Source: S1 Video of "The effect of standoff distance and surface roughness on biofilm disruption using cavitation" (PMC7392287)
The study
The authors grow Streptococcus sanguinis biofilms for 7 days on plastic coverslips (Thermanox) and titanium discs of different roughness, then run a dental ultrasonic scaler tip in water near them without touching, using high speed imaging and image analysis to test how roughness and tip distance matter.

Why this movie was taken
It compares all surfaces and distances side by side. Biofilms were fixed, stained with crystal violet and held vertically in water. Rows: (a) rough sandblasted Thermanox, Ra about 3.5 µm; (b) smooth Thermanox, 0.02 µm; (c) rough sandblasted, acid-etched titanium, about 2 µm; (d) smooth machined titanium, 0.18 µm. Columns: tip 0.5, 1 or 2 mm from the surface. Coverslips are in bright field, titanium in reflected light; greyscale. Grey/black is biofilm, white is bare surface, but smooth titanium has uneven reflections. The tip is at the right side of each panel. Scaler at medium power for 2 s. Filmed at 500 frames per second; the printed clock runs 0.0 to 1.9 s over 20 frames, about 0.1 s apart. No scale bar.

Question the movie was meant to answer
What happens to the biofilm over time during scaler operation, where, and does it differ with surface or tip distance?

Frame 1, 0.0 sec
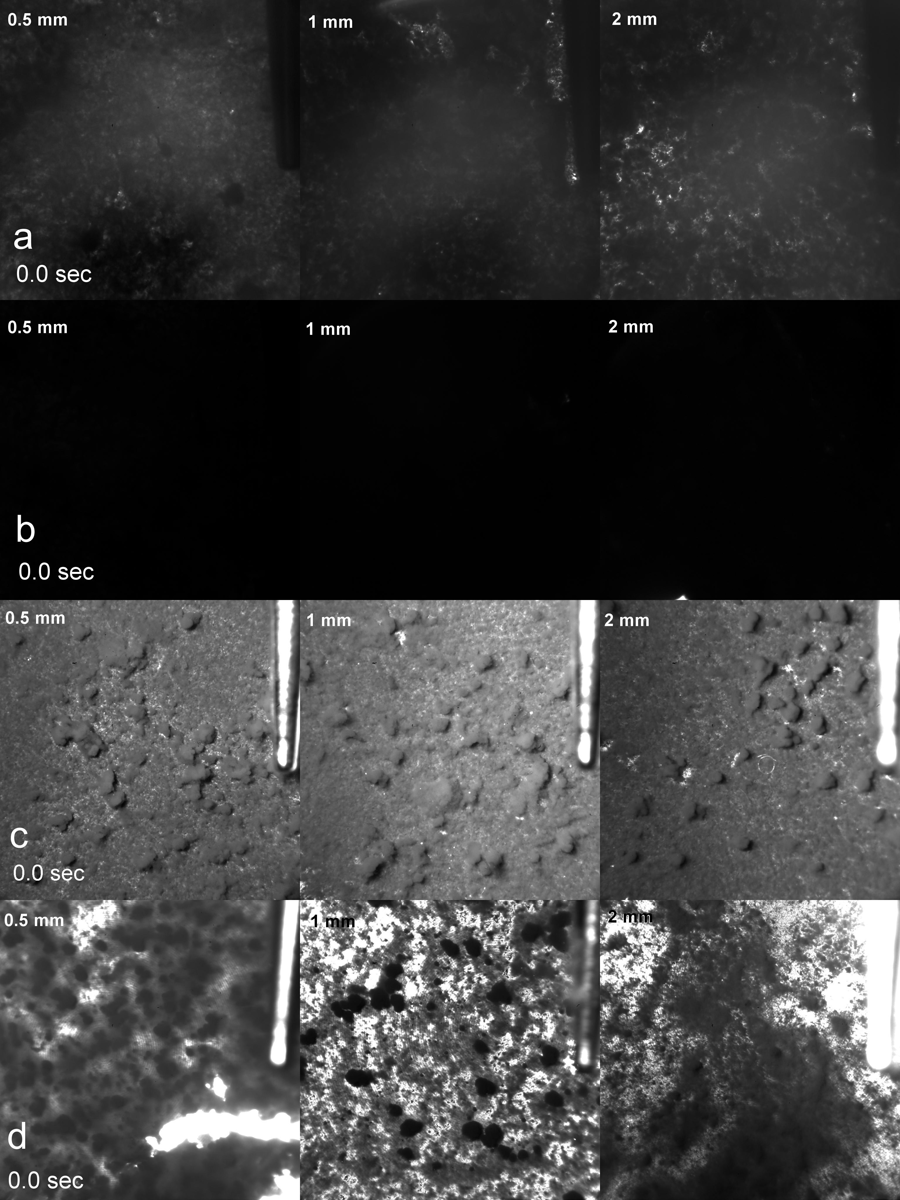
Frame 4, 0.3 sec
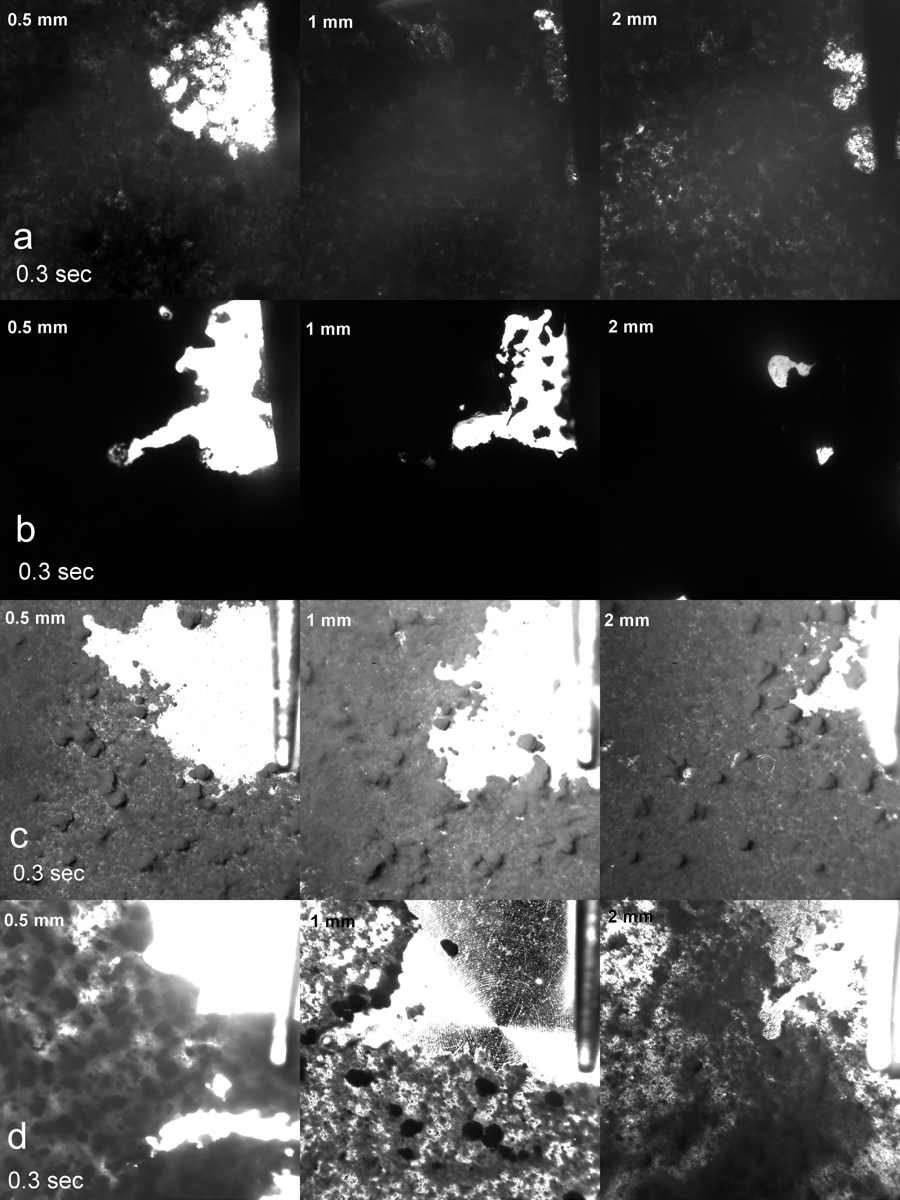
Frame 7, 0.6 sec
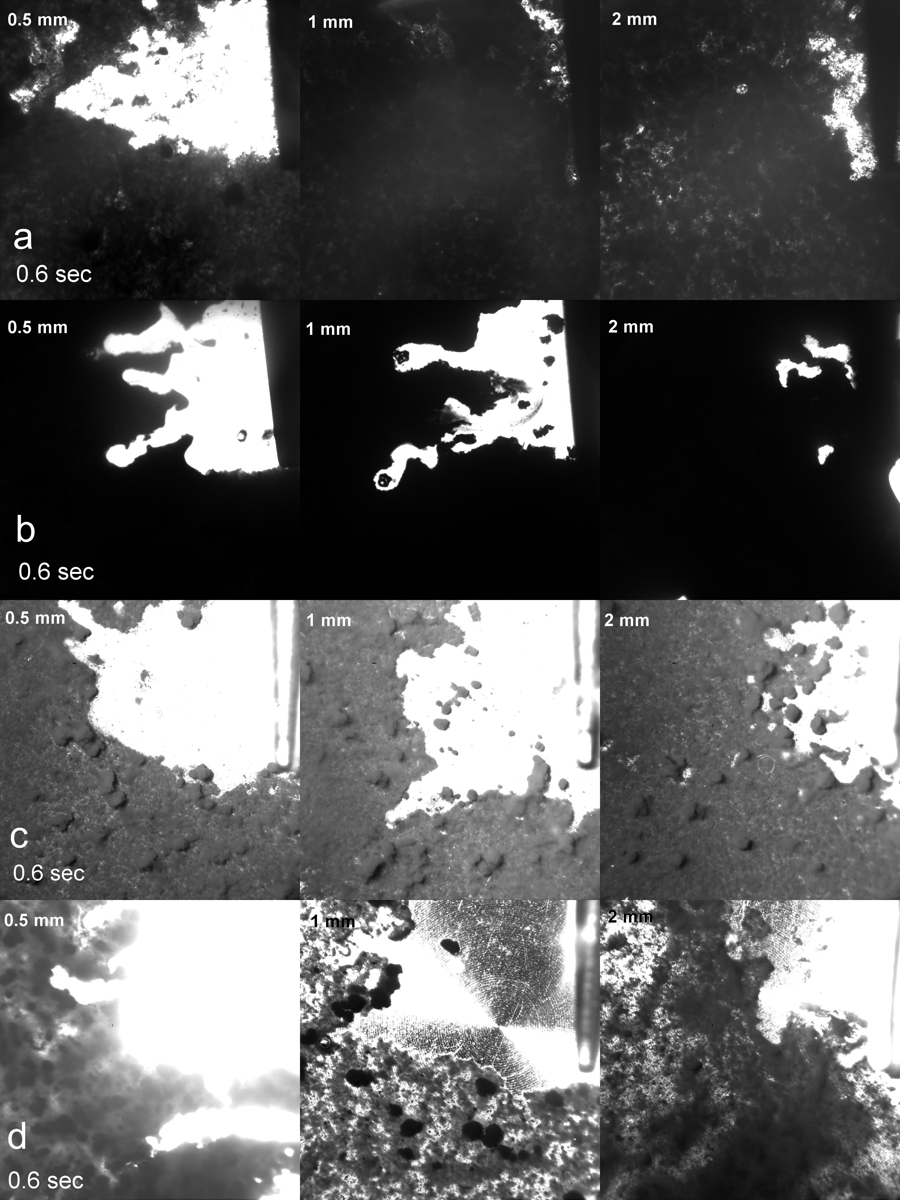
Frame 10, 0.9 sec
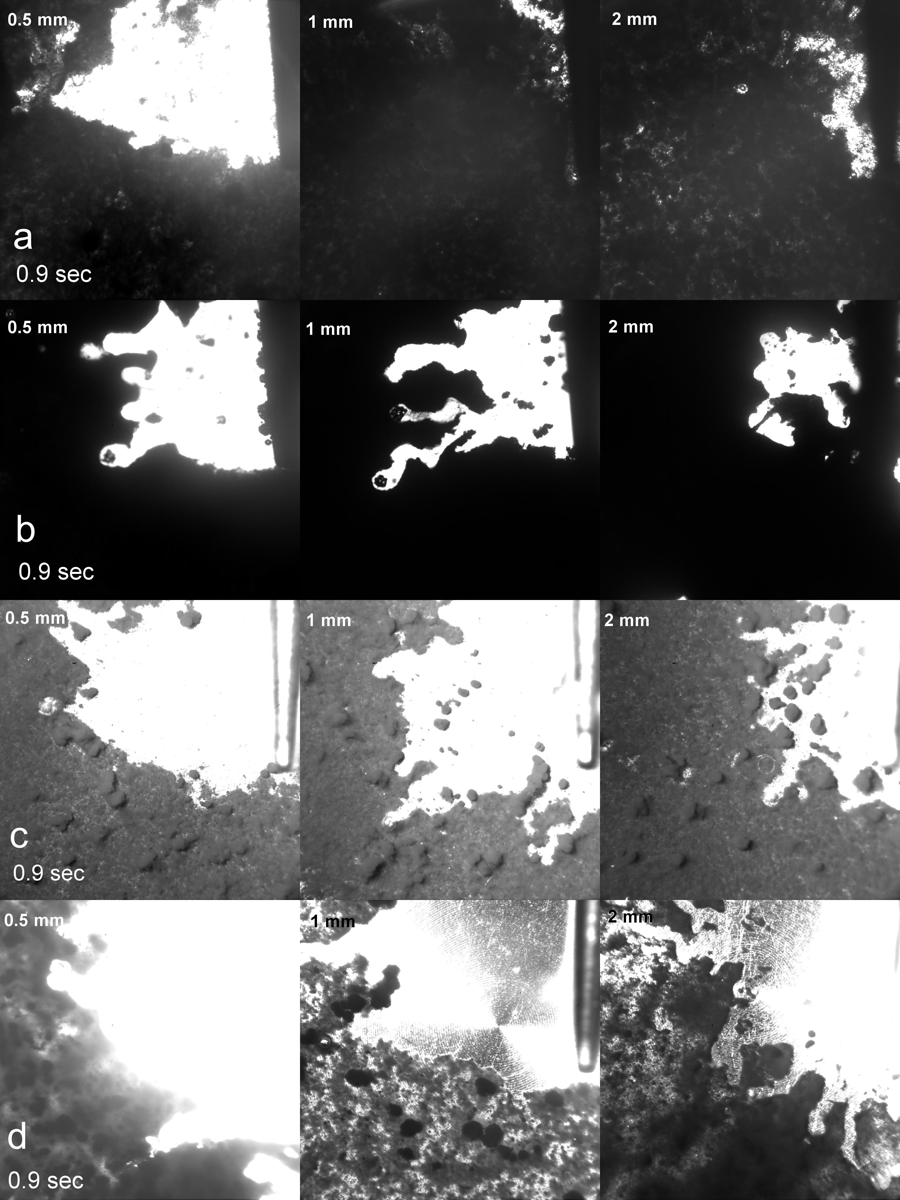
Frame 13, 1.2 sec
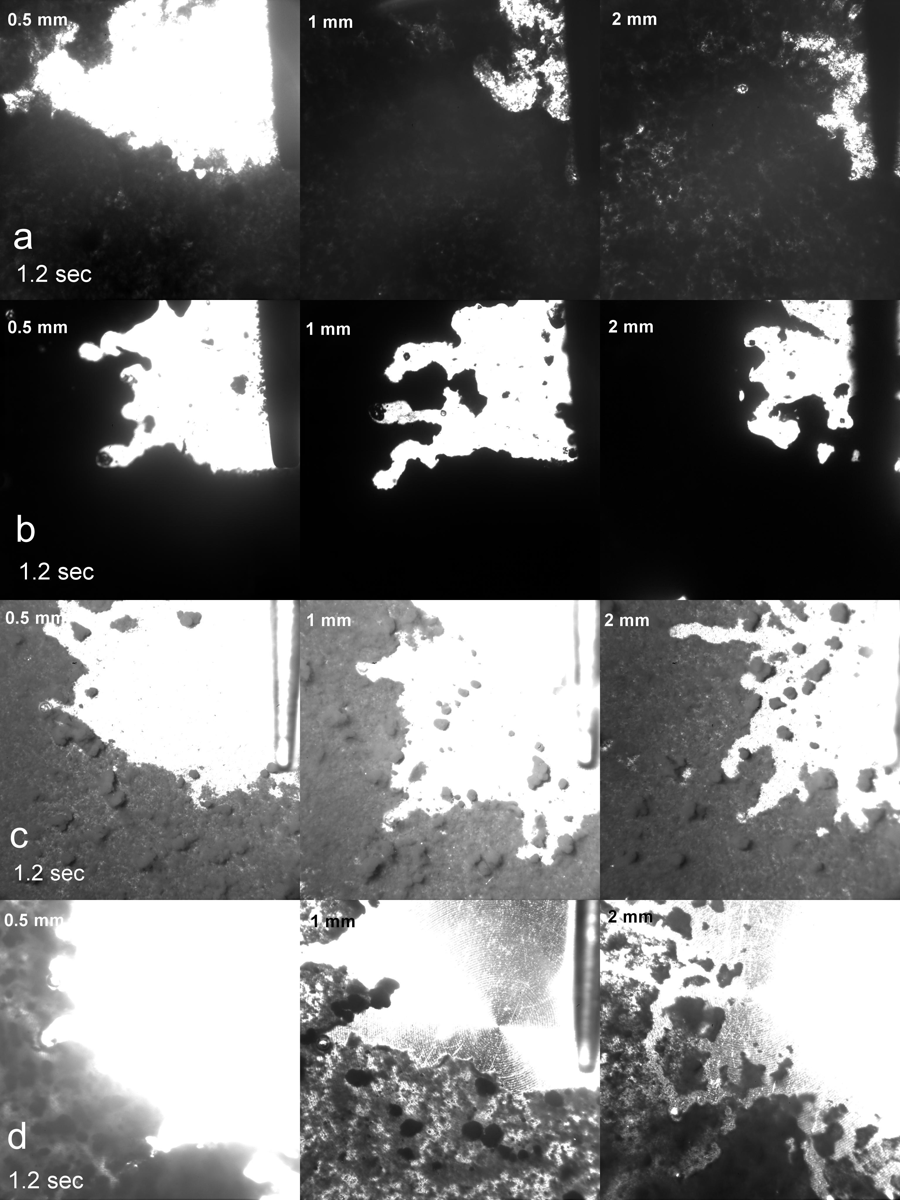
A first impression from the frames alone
Isolated bubble-sized spots appear inside intact film, ahead of the clearing, where channels later run. Seen: at 0.2 s a faint ring sits alone in opaque film at 1 mm. A ring lies at about the same place at 0.5 s, and the middle channel opens through it by 0.6-0.7 s. At 0.3 s two faint spots lie beyond the clearing near the coming lower channel, which reaches that place by 0.4 s. Small rings also sit in intact film beyond the 0.5 mm clearing at 0.2-0.3 s. Inference: a channel may start where a bubble cluster lands and thins or perforates film remotely, then link back to the clearing, as well as by outward burrowing from the edge. The notes describe only edge-led erosion. A bubble lying above film that blocks the light should be invisible, so light at these spots implies thinned or perforated film.

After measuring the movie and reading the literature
Light spots ahead of the cleared biofilm edge
While an ultrasonic scaler cleaned biofilm from smooth plastic, small isolated spots of light appeared in still-dark film ahead of the cleared area, and two of the five channels I followed later ran through such spots while three did not.

The source paper describes biofilm being cleaned outward from the scaler tip, with channels leaving the main cleared area. On smooth plastic this movie shows spots of light breaking through opaque film ahead of that area. Whether they start channels is not settled: two of five channels I followed ran through an earlier detached spot and three did not. The 500 fps originals, which would decide, are not available.

The clearest spot is at 1 mm. It is dark before the scaler starts, glimmers at 0.1 s, is a ring at 0.2 s and is a bare bright dot in the same place at 0.3 and 0.4 s. It starts nearly 50 px, roughly 0.8 mm, ahead (scale estimated from Fig 5). A bubble cluster then covers it, the clearing arrives at 0.6 s, film or debris covers it again at 0.7 s, and the middle channel runs outward from there. Two more spots at 0.3 s lie where the lower channel runs at 0.4 s, and that segment is split from the clearing by a 4-5 px dark strip that depends on threshold and may be a lifted flap. At 0.5 mm two early spots are swallowed within one frame.

Across the smooth plastic panels 13 of 24 spots were cleared three frames later, against 7.8 expected for film at the same distance and height. Measurements against the reading: 6 of 24 spots never opened, the clearest spot took five frames, the 2 mm panel alone was not significant, at least two of the 24 are channel tips, and spots are not independent. Weak film would give the same association.

The observation is therefore confirmed and the interpretation partly supported. What is seen is isolated light, its timing and later clearing. That bubbles made the holes, and that holes seed channels, is inferred. A bubble cluster burrowing from the edge between frames remains the leading rival, since clusters sit at advancing channel tips.

The paper says individual bubbles on the surface probably did the cleaning at 1 and 2 mm, and Fig 5 shows an isolated patch on rough titanium without comment. Bubbles are known to open holes in young biofilm without ultrasound. I found no description of spots ahead of the front joining back, in a search limited to open papers. This is a modest new case of a known kind.

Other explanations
1) A bubble cluster leaves the clearing and burrows continuously; the spots are its leading end seen at 0.1 s sampling (about 50% as the main route for channels). For: 3 of 5 channels show no earlier spot, bubble clusters sit at advancing channel tips in frames 5-8, the lower spots lead by only one frame, and the frame 5 gap may be a lifted flap. Against: the middle spot is fixed in frames 2-5 with dark film between.
2) Weak or thin film that leaks light once slightly eroded and later clears easily, so the spot marks weakness and does not cause the channel (about 30%, not exclusive). For: it predicts the same association. Against: nothing above noise at the main spots in frame 1, but that does not exclude weak attachment.
3) Glints from bubbles on the camera side (about 10% for the 1 mm spots; possible for faint unopened ones). Against: a saturated dot at the same place after the ring shape is gone.
4) Pre-existing pinholes (under 5% for the main spots; plausible for (92,133)).
5) Compression or display artefact (under 2%): contrast far above background and persistence over frames.

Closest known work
Nearest: PMC7392287 (source, opened): same movie, credits individual surface bubbles with cleaning at 1-2 mm, and reports channels and radial removal. What is left as new is only the order of events: isolated light ahead of the front before clearing, on the path of 2 of 5 channels.
PMC5460265 (opened, keyword passages): a passing air bubble opens about 15 um holes in early Pseudomonas biofilm where matrix is sparse; same idea of bubble-made holes, but no ultrasound, smaller holes and monolayers.
PMC4775067 (opened, keyword passages): same scaler type, bubble clouds lift off and move away from the tip, up to 1.5 mm; no biofilm.
PMC12343481 (opened, keyword passages): laser cleaning removes bacteria in distant areas with no cavitation seen there; different source, no holes linking to channels.
PMC12648606 (opened, keyword passages): ultrasound and microbubbles on S. aureus biofilm, bubble motion and removal beyond the focus, citing microbubble tunnelling in gel; no remote-hole sequence in passages read.
Not opened: Rivas et al., cited by the source as showing similar removal, so priority is not excluded.

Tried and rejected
Pre-existing pinholes: rejected for the main spots (frame 1 max 1-6), kept for (92,133). Noise: rejected against random dark positions. Direction bias in the controls: tested with height-matched controls; the excess of cleared spots stayed in all five settings. Every channel starts at a spot: rejected, 3 of 5 had none. Every spot becomes cleared: rejected, 6 of 24 did not. A hole that stays visibly open: narrowed, because (162,107) dims in frame 6 and is covered again in frame 8. Lower channel proven disconnected: not accepted, the gap varies with threshold and frame. Rough titanium 1 mm as clean replication: not accepted, spots already bright in frame 1 (181 and 242). The first connectivity run failed on an empty saved file and was rerun.

